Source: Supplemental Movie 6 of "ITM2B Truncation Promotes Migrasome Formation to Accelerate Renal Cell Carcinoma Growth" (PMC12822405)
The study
The authors examine ITM2B, which is often cut into shorter forms, in kidney cancer cells. They ask whether its N-terminal fragment has a role in migrasomes, the vesicular organelles associated with the retraction fibres that migrating cells leave behind.

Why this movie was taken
It is part of a set of live recordings of the ITM2B fragment together with SMS2 (sphingomyelin synthase 2), an enzyme already linked to migrasomes. Human 786-O renal carcinoma cells express the GFP-tagged N-terminal ITM2B fragment (green; probably residues 1-115, as in the companion movie) and SMS2-mCherry (red); overlap looks yellow. It is a single merged panel of retraction fibres at high magnification; no cell body is evident in the first or last frame. For live migrasome imaging, cells were grown on fibronectin-coated glass. The printed clock runs from 00:00 to 10:49, probably minutes:seconds, though the units are not stated. No scale bar is visible.

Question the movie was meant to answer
Where are the ITM2B fragment and SMS2 on the retraction fibres, and do their distribution and the shape of the fibres change over time?

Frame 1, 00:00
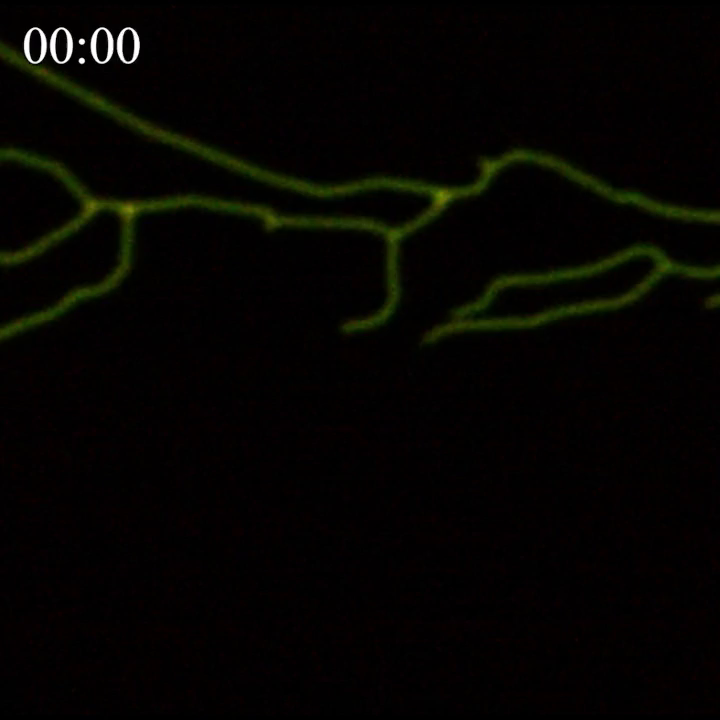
The 786-O cells have left behind a branched network of retraction fibres, thin membrane tubes drawn out from the rear of a migrating cell and held to fibronectin by integrin adhesions. In other work, migrasomes swell from such fibres at tips and branch points. SMS2, a multipass membrane enzyme that makes sphingomyelin from ceramide, gathers into adherent foci that mark the future sites, and tetraspanin- and cholesterol-rich domains then help the membrane swell. The ITM2B fragment, if it is residues 1-115, should keep its transmembrane segment and so travel in the same membrane. The experiment asks whether it joins SMS2 at such sites, and whether the fibres are remodelled there.

At the start, the fragment runs almost evenly along every fibre, with weaker SMS2 signal along the same tubes. Both are modestly enriched at several branch points, most clearly where two fibres meet in the close-up. These could be early migrasome sites, but simply more membrane at a junction would also brighten both labels. No fibre carries a clearly swollen, round migrasome yet. Short spurs and sharp bends probably mark local adhesions or remnants of broken branches, while the smooth curves suggest that parts of the network are not under strong tension.

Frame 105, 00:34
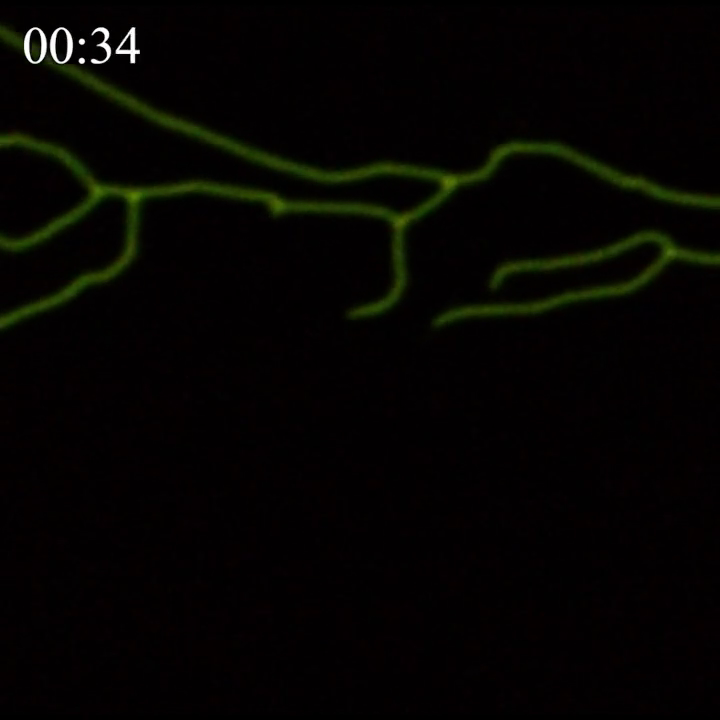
The retraction fibres are pulling in some of their side processes while the main network holds its shape. In the separate forked fibre, the upper branch has lost the tail that reached toward its neighbour's tip. The tail keeps its full length to about 00:21, then snaps back within roughly three seconds, leaving a hooked free end that barely changes after 00:24. The small spur on the bend beyond the close-up junction shrinks more gradually and is gone by about 00:29, leaving a smooth curve. Probably a weak integrin attachment let go in each case, and membrane tension drew the process back into the parent tube. The spur at the step in the middle fibre persists, so it may be better anchored.

The ITM2B fragment stays continuous along the tubes. SMS2-rich overlap at the junctions weakens and only partly returns, but focus and brightness vary too, so this is not clear evidence of protein leaving. No junction has swollen into a migrasome. The shared displacement of the whole network is drift; the opening image is simply held to about 00:07, so it tells nothing about those seconds.

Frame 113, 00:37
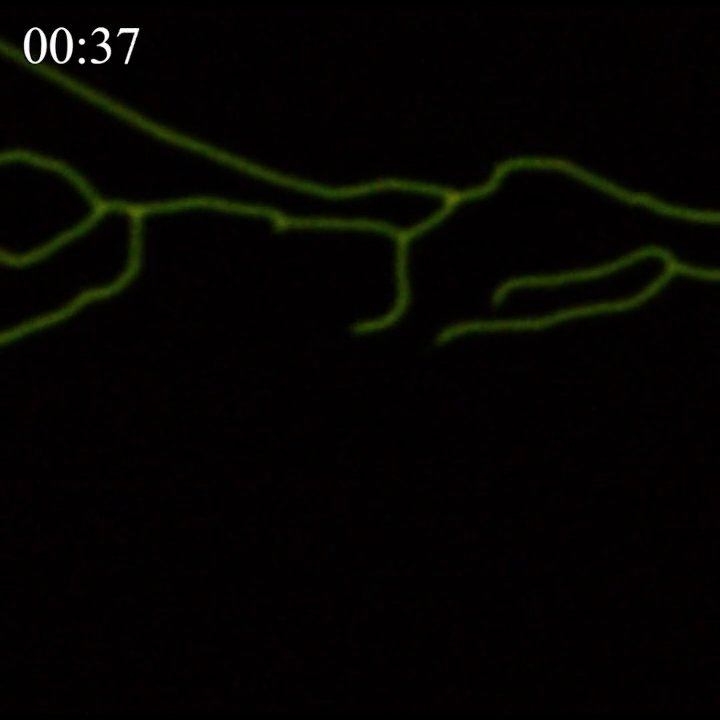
The retraction fibres hold their new shape over these few seconds. No further process is pulled in: the shortened upper branch of the separate fork keeps its hooked end, the other free tips stay put relative to the network, and the spur at the step in the middle fibre remains. The earlier retractions therefore look like brief, local releases rather than the start of a general collapse, probably because the remaining integrin attachments still balance the tension in the membrane tubes. The whole network shifts together, which is drift.

The ITM2B fragment still lines every fibre without gaps, and SMS2 overlap persists at the branch points. The overlap looks slightly stronger at the junction where the long upper fibre joins and weaker at the neighbouring one, but these differences are within frame-to-frame flicker, so they do not show SMS2 moving between sites. No junction or tip has swollen into a migrasome.

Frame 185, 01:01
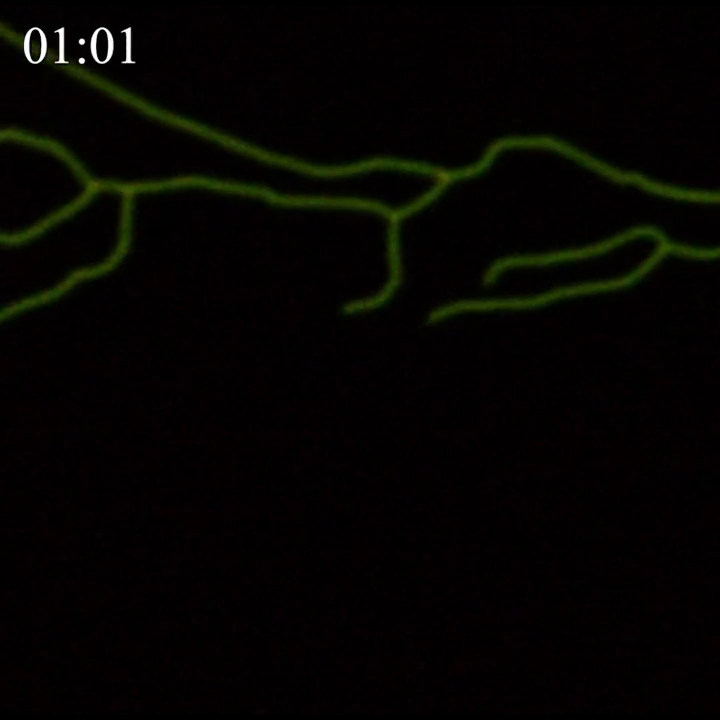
The retraction fibre network takes in another side process: the small spur at the step in the middle fibre persists to about 00:49, is shorter at 00:53 and is essentially gone by 00:57, leaving a smoother bend. This corrects the earlier suggestion that it was better anchored; it only held longer. Probably its attachment gave way and membrane tension drew it into the parent tube, although a spur tilting against the fibre would look similar. The free tips and the branch lengths hardly change, so the main attachments still hold, and this is the same kind of small, local tidying as before.

The ITM2B fragment remains continuous through the smoothed bend and leaves no bright focus there, so the absorbed membrane does not become a visible migrasome. SMS2 overlap at the branch points rises and falls within the flicker, with no sustained enrichment. No junction or tip swells.

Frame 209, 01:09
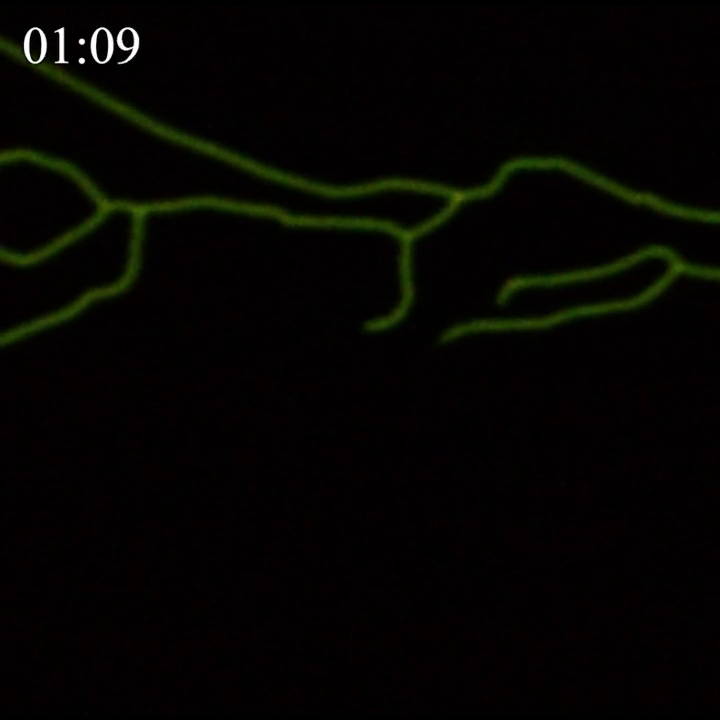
The free end of the branch hanging from the close-up junction is now drawing back. Its hooked tip loses a small part of the hook's length relative to that junction, mostly between about 01:05 and 01:08, while the upright part of the branch keeps its course. Both tips of the separate fork hold their positions relative to their own junction, so this is a local shortening rather than network-wide contraction or the shared drift. Probably the outermost attachment to fibronectin is peeling and membrane tension is drawing the slack back along the tube; a tip lifting out of focus could look similar.

The retracting end does not round up or gather a bright focus of the ITM2B fragment, which stays continuous along the branch. SMS2 overlap at the close-up's upper junction dips at 01:08 and returns by 01:09, so it is still flicker around a modest enrichment. No migrasome has swollen there or elsewhere.

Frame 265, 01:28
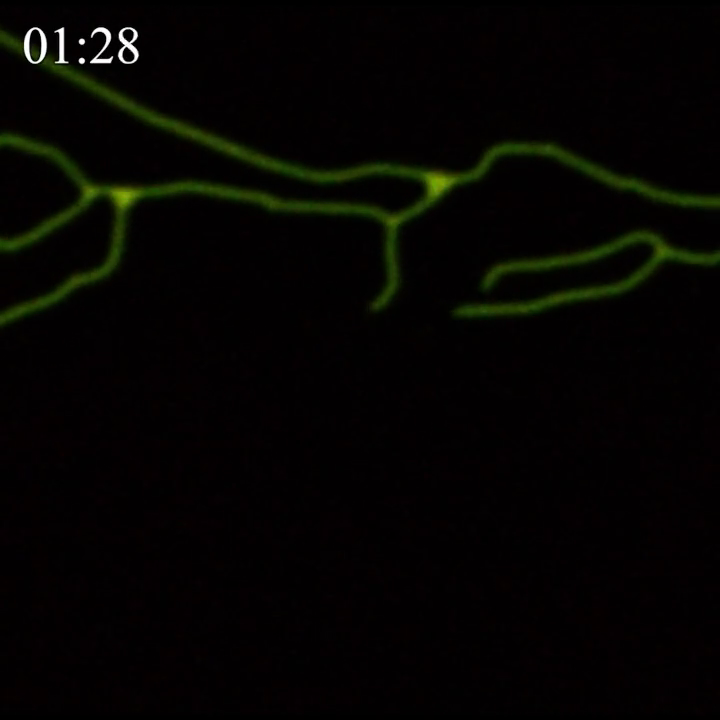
Two branch points of the retraction fibre network are now swelling, the first broad widening in this movie. A smaller filling of the same two sites comes and goes between about 01:13 and 01:18. The upper close-up junction and the junction where the left-hand side branch descends are narrow again at 01:21, partly filled at 01:25 and broad triangular patches by 01:28. The ITM2B fragment and SMS2 overlap brightly in both, so they build up together. This is probably early migrasome growth, with membrane and both proteins collecting where fibres meet, but neither patch is round yet. Extra membrane alone could raise both signals, and fibres zipping together could also make a triangle. The fibres stay sharp, so focus does not explain it. The neighbouring junctions brighten only slightly, so the swelling is site-specific.

The hanging branch loses most of its hook between 01:12 and 01:16, about when the small filling appears, and freed membrane could have fed it. The lower fork branch drops its bent end abruptly at about 01:27, when the broad swelling is already under way and on a fibre with no visible connection to it, so that release did not start it. The retracting ends gather no focus.

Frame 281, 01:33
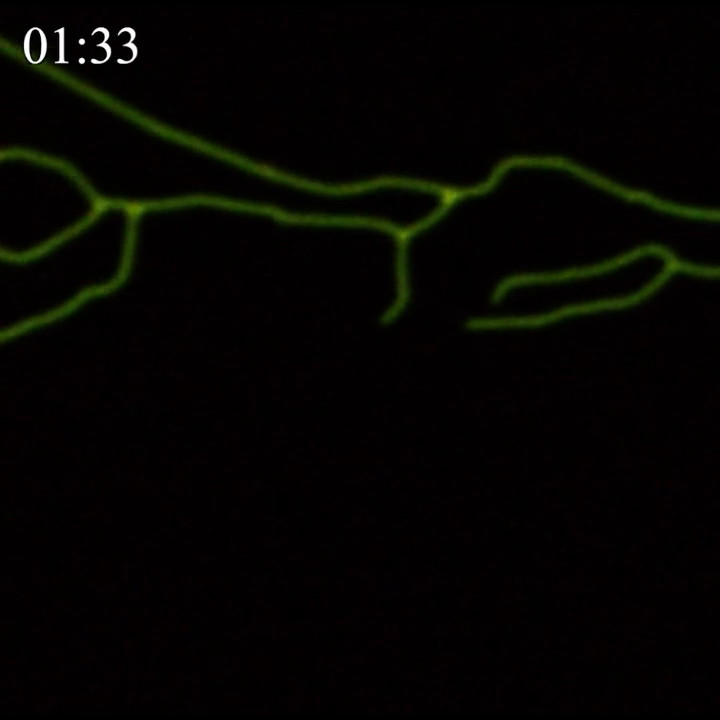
The two swollen junctions empty again, so the swelling was a brief, reversible pooling of membrane and not lasting migrasome growth, as I had suggested at 01:28. The upper close-up junction stays broad to 01:30, then narrows abruptly by 01:32. The left-hand junction shrinks over the same seconds, starting slightly earlier. Both return to narrow Y-shaped joints, the upper one keeping a small bright focus. The ITM2B fragment and SMS2 lose their excess together, as expected if both ride in the same membrane; nothing here shows SMS2 holding a stable site.

No vesicle is seen to detach, so the extra membrane probably flowed back into the adjoining tubes. The near-synchrony at two distant junctions suggests a shared change in tension or internal pressure, although a small vertical movement of the junctions could contribute. Fibre paths and free tips barely change apart from drift, so these swellings can collapse without visible retraction or breakage.

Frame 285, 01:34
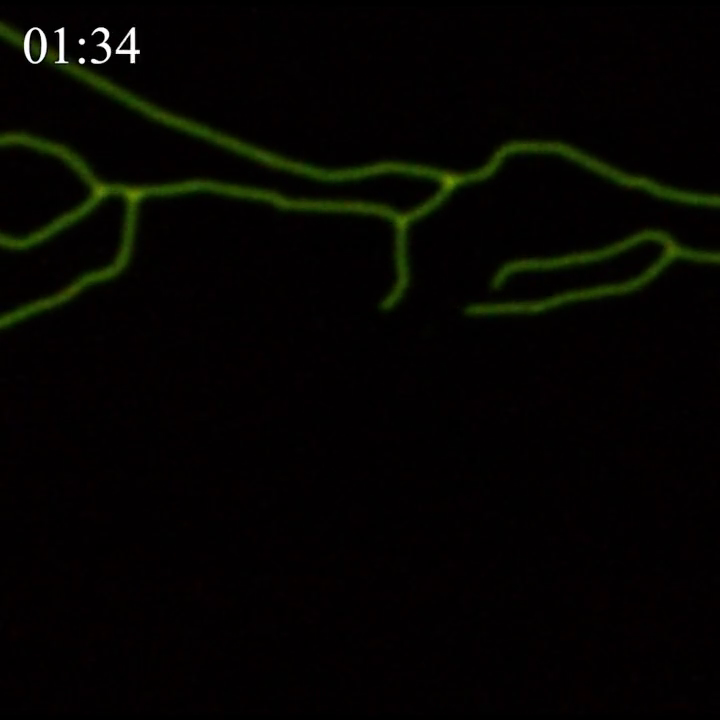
The retraction fibre network stays relaxed after the two junctions emptied, and no new swelling begins in this second. The upper close-up junction loses a little more of its leftover focus: its small filled corner at 01:33 is a slimmer Y-shaped joint by 01:34, and the ITM2B fragment and SMS2 overlap fades with it. This fits the last excess membrane draining into the adjoining tubes, but the step is close to the usual flicker. The left-hand pair of junctions keeps a modest overlap of both proteins with little change in shape, so emptying returns these sites to their earlier mild enrichment and does not strip them of either protein.

The hanging branch and both fork tips keep their lengths relative to their own junctions, so the attachments probably still hold. The whole network moves together, which is drift and not contraction.

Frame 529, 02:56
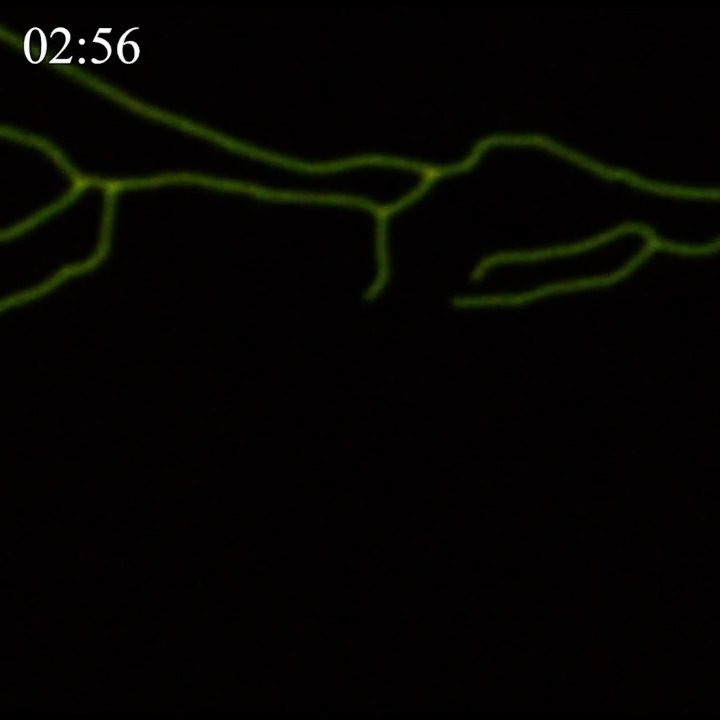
The retraction fibre network keeps pooling membrane at the same two junctions and emptying it again. The upper close-up junction and the junction of the left-hand descending branch fill broadly at about 01:38–01:45, less at 01:54–01:58, weakly a few more times around 02:02–02:16, and broadly again at 02:24–02:33; they then shrink slowly and are slim by 02:56. Each pool lasts only seconds and is rich in both the ITM2B fragment and SMS2. The two sites lie far apart yet rise and fall together, which favours a shared, fluctuating change in tension or internal pressure, with membrane collecting where the geometry allows. The fibres do not widen or dim in step with the pools, so focus movement is a less likely cause. In other cells, swellings on retraction fibres can also grow and shrink back without maturing (PMC9950420). None here rounds up or visibly sheds a vesicle, so these are still not established migrasomes.

The hanging branch and the lower fork branch creep back by only a few percent, with no step that matches a pool, which weakens the earlier suggestion that retractions drive the swelling. The fragment signal along the fibres only fluctuates.

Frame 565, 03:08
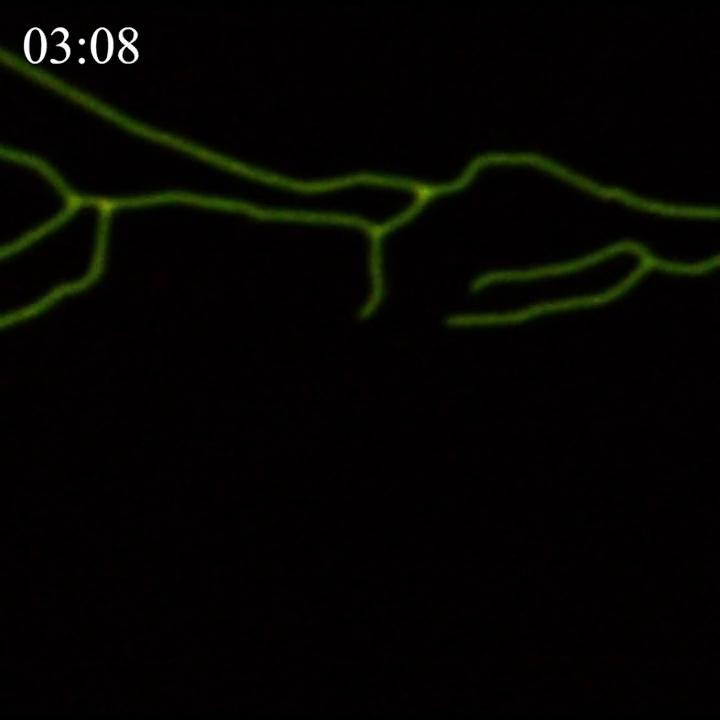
The retraction fibre network stays in its relaxed state after the last round of emptying, apart from one small further retraction. The upper branch of the separate fork draws in part of its hooked end between about 03:01 and 03:05, losing about a twentieth of its length, then holds, while the lower fork tip and the hanging branch keep their lengths. The change is small, but it persists, so probably another weak attachment to fibronectin let go; a tip tilting out of focus could look similar. The retracting end gathers no bright focus.

The upper close-up junction and the left-hand descending junction remain slim. Both carry a small focus of ITM2B fragment and SMS2 overlap at 03:08, but neither widens beyond the usual flicker, so no new swelling has clearly begun. The fragment signal along the fibres is slightly brighter than a minute earlier, so neither bleaching nor loss of the protein from the tubes is evident so far.

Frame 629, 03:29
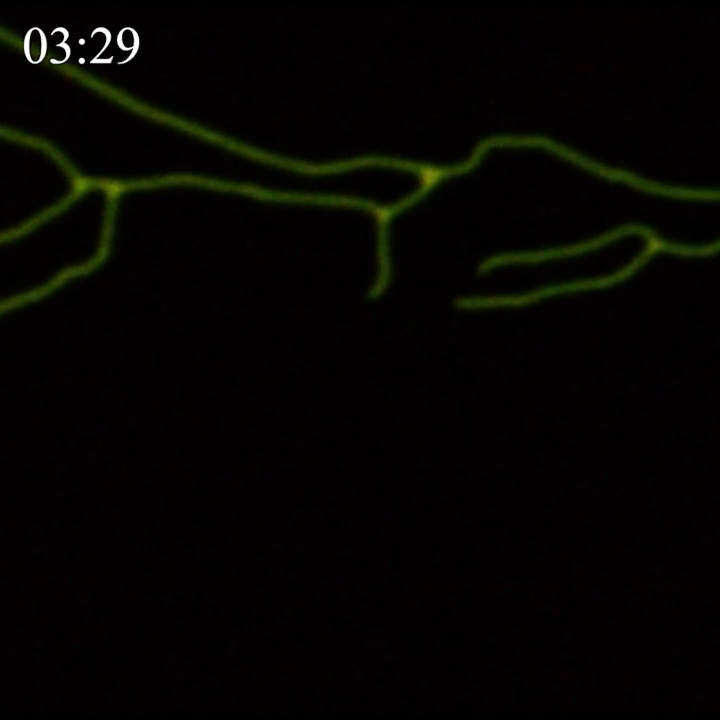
The retraction fibre network pools membrane again. The upper close-up junction and the left-hand descending junction fill partly at about 03:16–03:21, are slim at 03:24–03:27, and by 03:29 the upper one is a filled triangle rich in both the ITM2B fragment and SMS2, while the left-hand one fills more modestly. Both proteins rise together again, as expected if the same extra membrane carries them.

The fillings come at irregular intervals, some of them only a dozen seconds apart, so they do not follow a fixed clock. That suits membrane tension or internal pressure that fluctuates, and argues against a periodic movement of stage or focus. The whole network jitters sideways in almost every frame, whether or not the junctions are filled, so the shift after 03:25 does not explain this pool. The free tips keep their lengths, so visible retraction again does not accompany the filling. SMS2-rich specks along the long upper fibre come and go without a traceable path, so they do not show transport into the junction. Neither site is a rounded migrasome.

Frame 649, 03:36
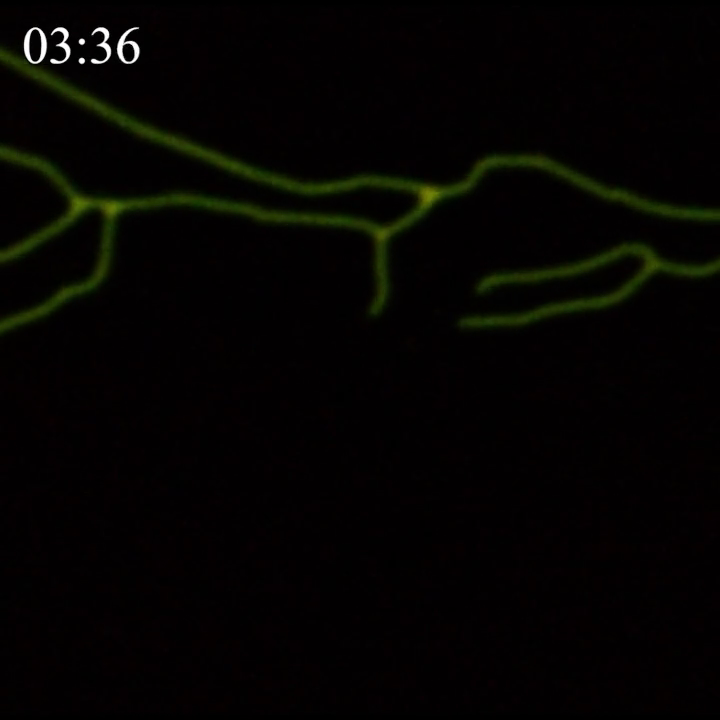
The upper close-up junction holds its new membrane pool and does not empty at once. It stays a filled triangle from 03:29 to 03:36, with the ITM2B fragment and SMS2 overlapping throughout, so the extra membrane and both proteins are retained together for at least seven seconds. The junction neither rounds up nor clearly enlarges further, so it is still a broadened branch point and not an established migrasome.

The left-hand descending junction brightens briefly near 03:30, then returns to a modest filling, and the neighbouring junction above the hanging branch stays slim. Membrane therefore seems to be held mainly at one site, perhaps because local geometry or adhesion favours it. The whole network shifts abruptly while the pool persists, so sideways drift alone does not create or empty it. The hanging branch and the lower fork branch shorten by only a few percent, and only after the pool has formed, so the hold needs no obvious retraction.

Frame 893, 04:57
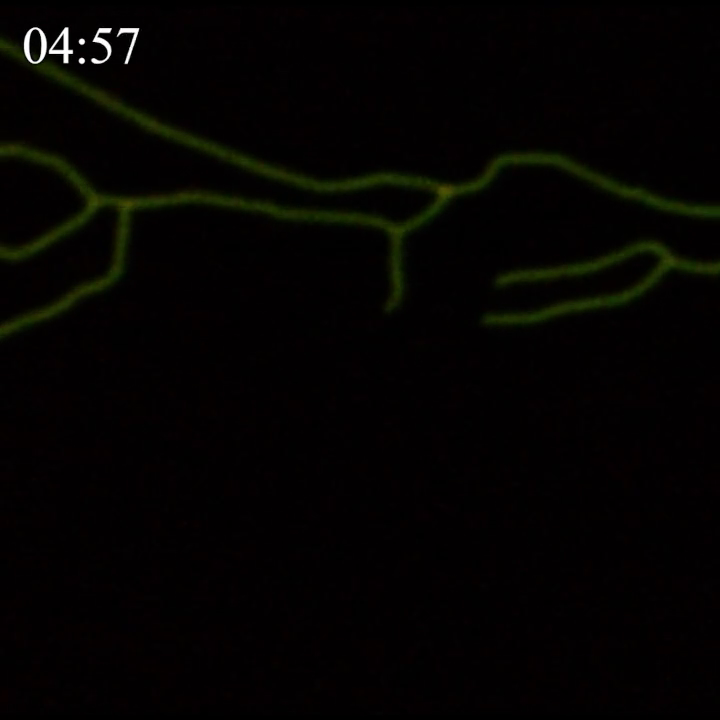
The retraction fibre network releases its membrane pool, in two steps. The upper close-up junction is slim by about 03:41, refills partly together with the left-hand pair around 03:52–03:57, and all are slim by 04:02. The ITM2B fragment and SMS2 lose their excess together, as before, and no vesicle is seen to detach, so membrane probably drains into the adjoining tubes. After that the junctions stay quiet for almost a minute: a slight filling near 04:30 is barely above the flicker and no broad triangle appears. The pooling is therefore episodic, as if the tension or pressure that drives it has eased for a while.

The lower fork branch shortens between 04:16 and 04:30 and then holds, probably because another outer attachment to fibronectin gave way. The hanging branch barely changes, so the release is local. At 04:57 the upper junction keeps a small focus with both proteins. It is no more SMS2-rich than this junction usually is when slim, and the fragment and SMS2 signals are both somewhat dimmer along the fibres, so brightness or focus explains its look without SMS2 accumulating.

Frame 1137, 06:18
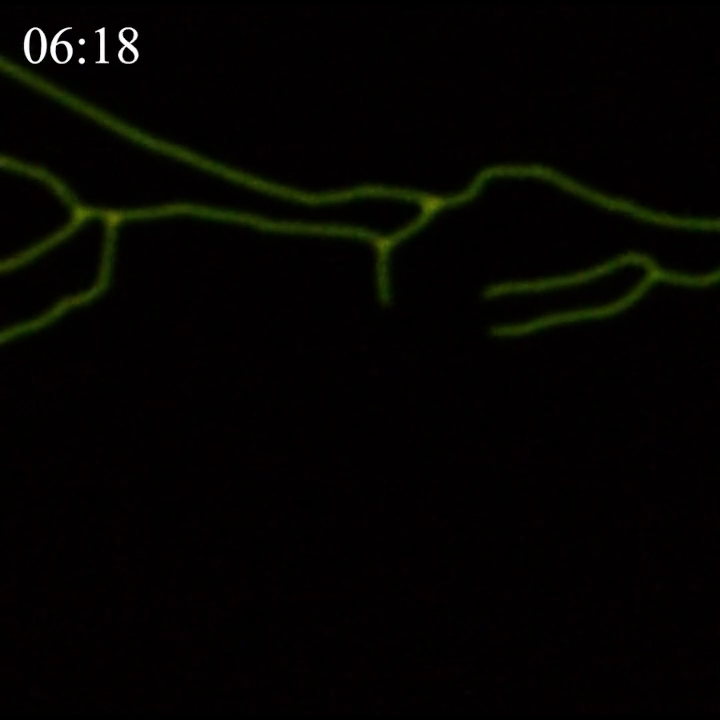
The retraction fibre network loses more of its free branches while its connected fibres hold. The hanging branch gives up its remaining hook between 05:10 and 05:20, stays nearly steady to about 05:52, then shortens again by 06:02, leaving a straight stump. The lower fork branch draws back in the same 05:10 to 05:24 window and now ends short of its upper neighbour, which barely changes. These pauses and steps fit fibronectin attachments releasing one after another, with tension pulling the freed tube into the parent fibre. Neither end collects a bright focus.

The upper close-up junction and the left-hand pair resume their pooling: they fill modestly at 05:20–05:27 and again at 05:46–05:54, drain by 05:57, and are partly filled once more from about 06:05 to 06:18, rich in both the ITM2B fragment and SMS2. The first of these fillings directly follows the joint retraction, so retracted membrane could feed it, but earlier pools formed without retraction, so the link stays unproven. None rounds into a migrasome.

